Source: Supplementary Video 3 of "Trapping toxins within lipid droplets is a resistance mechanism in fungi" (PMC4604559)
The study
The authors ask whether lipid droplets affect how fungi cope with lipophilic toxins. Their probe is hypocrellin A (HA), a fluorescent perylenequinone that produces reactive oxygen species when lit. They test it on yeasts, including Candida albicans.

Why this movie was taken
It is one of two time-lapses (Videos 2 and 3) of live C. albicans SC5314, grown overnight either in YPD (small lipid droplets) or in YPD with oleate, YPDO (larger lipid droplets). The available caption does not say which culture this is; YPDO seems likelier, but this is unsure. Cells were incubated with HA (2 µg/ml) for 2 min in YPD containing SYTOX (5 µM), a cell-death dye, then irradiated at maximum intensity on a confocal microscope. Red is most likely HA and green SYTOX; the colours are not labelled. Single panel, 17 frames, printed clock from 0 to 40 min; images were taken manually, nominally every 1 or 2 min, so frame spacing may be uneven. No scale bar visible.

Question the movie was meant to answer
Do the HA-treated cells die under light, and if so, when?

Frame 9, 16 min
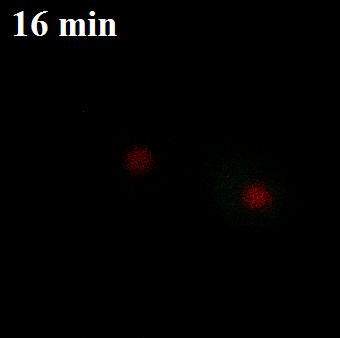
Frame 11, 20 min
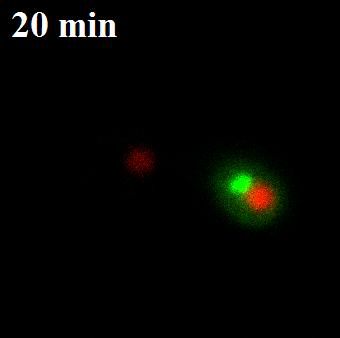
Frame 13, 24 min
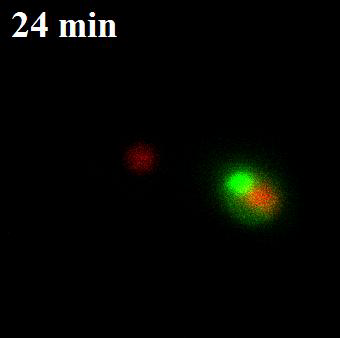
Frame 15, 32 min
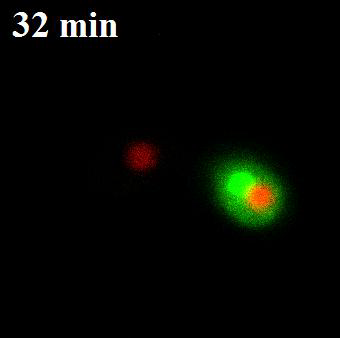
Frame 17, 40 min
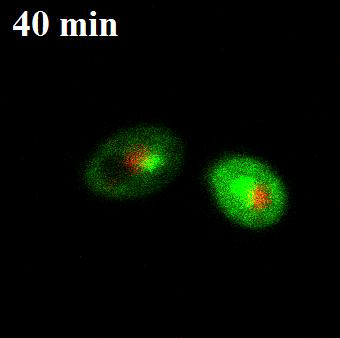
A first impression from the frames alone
Each cell's hypocrellin store brightens as its own plasma membrane fails, and the gain begins with the first faint leak. Seen: the first cell's HA rises from 12 to 16 min while its SYTOX is still a faint haze, then rises strongly by 18-20 min; the neighbour's HA stays weak. The later cell's HA rises between 36 and 40 min, when SYTOX fills it, while the first cell's store does not brighten. Two cells doing this at different times argue against a field-wide imaging change. Inference: a light-damaged membrane may admit more photosensitiser, which makes more reactive oxygen and opens the membrane further, a positive feedback that would explain a long lag followed by sudden failure. Other readings: efflux stops when ATP runs out, quenching of concentrated HA is relieved, or the store moves into focus as the dying cell settles.

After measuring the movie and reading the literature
Dying yeast's light-activated toxin store brightens
In 2 of 2 yeast cells in one movie, the fat droplet holding a light-activated toxin became about two to three times brighter relative to its neighbour around the time that cell's outer membrane failed, but without depth stacks or repeats this cannot show whether more toxin entered or the droplet simply looked brighter.

The tests that would decide the mechanism (z-stacks, washing HA out, lifetime imaging, more cells, ROS in the same cell) cannot be run on these files. The timing part of the claim came out one for and one against.

Two oleate-grown Candida cells each carry one lipid droplet filled with hypocrellin A (HA), a toxin activated by light. Does the store brighten as that cell's membrane fails?

In 2 of 2 cells it does, relative to the neighbour, but with unequal support. The droplets stay nearly equal from 1 to 12 min (right/left 1.02-1.20). The ratio reaches 1.58 at 16 min, when SYTOX is a faint haze in the right cell, and 3.14 at 18 min, while the left droplet barely changes. The 18-min frame is not clipped, and SYTOX spill is far too small to explain it. Imaging did vary: both droplets halve at 10 min and both swing at 32-36 min, so only comparison with the neighbour is safe.

In the left cell the droplet doubles between 36 and 40 min as SYTOX floods in, while the right one stays level. This is one noisy final frame, and the same droplet was equally bright at 8 min. Its first clear leak, at 36 min, brings no gain: the ratio is 3.22, against 3.24 at 28 min. The claim that the gain begins with the first leak therefore holds weakly in 1 of 2 cells and fails in 1 of 2.

Focus remains a rival. Printed DIC shows the right cell shrunken and blurred by 16 min and the left cell reorganised at 40 min. The right droplet shifts and widens, as a section moving towards the middle of a sphere would. Against this, its core is equally bright at 28 and 36 min although the cell outline sharpens; however, its width and fitted integral do fall between those times.

Video 2's single cell does not clearly repeat the effect. HA almost triples before any SYTOX is seen, doubles at the first leak and then plateaus, and its larger droplet fades.

The favoured reading, inferred, is that membrane failure lets more HA reach the droplet; no wash is mentioned. Brighter emission from the same HA is a serious rival. Positive feedback is untested, and the authors' view that droplet-held HA makes less reactive oxygen counts against it.

Supplementary Fig. 8B prints the brightening without comment. The nearest opened paper, PMC8326406, already reports photosensitiser entering light-damaged C. albicans. Only the droplet location and per-cell timing, in two cells, may be new.

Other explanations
1. Focus or shape change, about 25%. For: printed DIC at 16 min shows the right cell shrunken and blurred compared with 2 min, and the left cell reorganised at 40 min. The right body shifts and widens by 16 min; a section moving towards the middle of a spherical droplet looks both brighter and wider. Its width and fitted integral also change between 28 and 36 min. Against: its peak-region brightness is equal at those two times despite a sharper cell edge. Needs a z-stack.

2. Higher yield from the same HA (dequenching, or pH or solvent change in the dying cell), about 20%. For: no HA movement needed. Against: no direct evidence either way; needs lifetime imaging.

3. Ordinary loading, below 5% as the cause of the jump. Dark uptake peaks within 10 min and fits the 0-8 min rise shared by both cells, not a one-cell jump at 18 min.

4. Bleed-through, laser or gain change, or clipping, below 5% for the right cell: rejected by bleed ratio, neighbour and the unclipped 18-min frame. These do affect the shared 8-10 and 28-36 min changes.

5. Loss of efflux when ATP runs out: possible, included in the best explanation, not testable here.

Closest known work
NEAREST: PMC8326406 (opened at passages): TMPyP sits in the C. albicans envelope and spreads through the cell after blue light; it cites Lambrechts et al. for 'massive influx' of TriP[4] through a light-damaged membrane (original not opened). Same: light damage admits more photosensitiser in this species. Different: cationic porphyrins, before/after images, no lipid-droplet store, no per-cell timing against a death dye.

PMC12944341 (opened at passages): hypericin, a related lipophilic quinone, gives a biphasic, light-dependent signal in C. albicans; the authors suggest disaggregation, efflux pumps and altered permeability. Different: whole-field area, no death dye.

PMC6691099 (opened at passages): HA plus light permeabilises C. albicans (PI); passages read contain no HA uptake after damage.

PMC13628624 (opened at passages): single-cell PI entry in bacteria under photodynamic treatment; no droplet store.

PMC4459871 (opened at passages): accumulation and efflux of photosensitisers in C. albicans, in bulk.

LEFT AS NEW: only the droplet as the place that brightens, timed within 2 cells.

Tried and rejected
Bleed-through measured in leaked cytoplasm and over nuclei: too small in the right cell. Field-wide gain: present, handled by R/L. Clipping: absent at 18 min. Gaussian-fit integrals give the same jump (R/L 0.67 at 12 min, 1.21 at 16, 2.36 at 18), but negative fitted backgrounds make absolute totals unreliable. Focus: widths, edge sharpness and printed DIC checked; not excluded. Early-leak claim checked with a whole-cell mask: fails for the left cell. That mask is fixed from the last frame, so early cytoplasm values are approximate. Nine searches found no report of a droplet store brightening at membrane failure; that is not proof of absence.

